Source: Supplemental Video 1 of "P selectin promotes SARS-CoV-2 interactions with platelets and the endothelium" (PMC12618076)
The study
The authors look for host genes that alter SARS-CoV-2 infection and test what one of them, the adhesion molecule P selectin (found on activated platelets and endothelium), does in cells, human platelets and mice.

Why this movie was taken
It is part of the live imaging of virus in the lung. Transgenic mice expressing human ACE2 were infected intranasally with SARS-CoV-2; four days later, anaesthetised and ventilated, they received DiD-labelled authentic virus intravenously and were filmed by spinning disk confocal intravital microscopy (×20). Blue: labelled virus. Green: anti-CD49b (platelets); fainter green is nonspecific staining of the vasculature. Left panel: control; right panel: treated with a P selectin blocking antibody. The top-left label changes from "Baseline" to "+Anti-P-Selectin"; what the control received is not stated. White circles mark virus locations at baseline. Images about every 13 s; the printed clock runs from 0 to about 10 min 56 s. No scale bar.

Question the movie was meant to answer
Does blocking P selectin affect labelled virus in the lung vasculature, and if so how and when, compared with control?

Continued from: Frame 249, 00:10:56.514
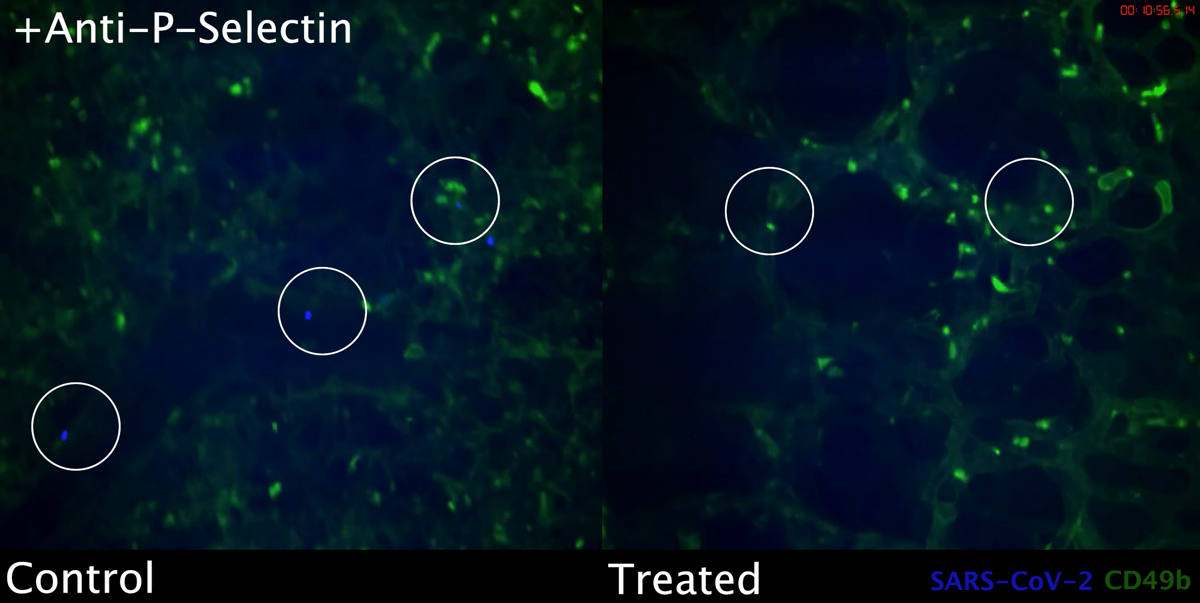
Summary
The lung's capillaries carry blood around air-filled alveoli, and labelled virus lodges in them. P selectin on activated platelets or endothelium could help hold it, though neither P selectin nor endothelial binding was imaged. From 0:00 to 1:20 the main deposits in both lungs stayed put while platelet-like cells moved around them, so the virus was arrested rather than flowing.

With the antibody label on, the treated lung's brightest deposit had split by 2:27, its signal undiminished, and left its site by 2:41. Virus with a little under half that signal, probably part of the same deposit, paused in neighbouring vessels for about two minutes and was gone by 4:41. None visibly resettled at the original site through 10:56. The second treated deposit lost more than half its brightness at 2:27 and faded to about a tenth by the end. Two other virus spots were slowed in the treated lung, one from 2:27 to 4:41, the other from about 5:35 to 10:02.

All three control deposits remained, the platelet-associated one dimming, and a late-arriving fourth was retained from 4:41. CD49b-positive cells kept slowing, lodging and leaving in both lungs, so platelet turnover alone does not mark the blockade.

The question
The movie answers partly. It supports the idea that blocking P selectin loosens virus already held in lung vessels: the main treated deposit is present at 0:00 and 1:20, split at 2:27, absent at 2:41 and still absent at 10:56, while all three control deposits persist. By the clock, loss comes within about 30 s of the last baseline frame. However, the treated scene jumps at the label change and the control does not, so a pause there is possible and the true delay after injection is unknown. The effect, if real, is incomplete: displaced virus was held again until 4:28, the second deposit faded in place, and other virus spots were still slowed for minutes. One clear release in one animal cannot exclude injection-induced flow changes or chance, the control's treatment is not stated, and the movie cannot show whether P selectin on platelets or on endothelium is involved.

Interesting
1. The control's late-arriving virus creeps from 4:41 to 10:56 in short moves with long pauses, such as 8:02 to 8:55, covering about six of its own widths while its neighbours largely hold. A crawling leukocyte, such as a monocyte or neutrophil, may carry it; stepwise slipping along endothelium is the alternative. I am confident of the movement, but not of the carrier. Label Ly6G and CX3CR1 cells and track the virus with them.

2. The displaced virus left in two steps, with about two minutes of holding under the antibody. A second, weaker attachment or a narrow capillary could explain this. Confidence is low to moderate, since its identity crosses a gap between frames. Image faster with a flow tracer, and add integrin or ACE2 blockade.

3. A CD49b-outlined, leukocyte-sized cell present from 0:00 in the treated lung creeps along an alveolar rim from about 5:22, more than one body length by 10:56, stretching into a thin rod. A second, seen by 7:22, stays beside the same alveolus. They may be NK cells or platelet-coated leukocytes, crawling or being squeezed along. I am fairly sure of the creeping, unsure of identity. Co-stain NK1.1, CD45 and CD41, and compare an isotype antibody.

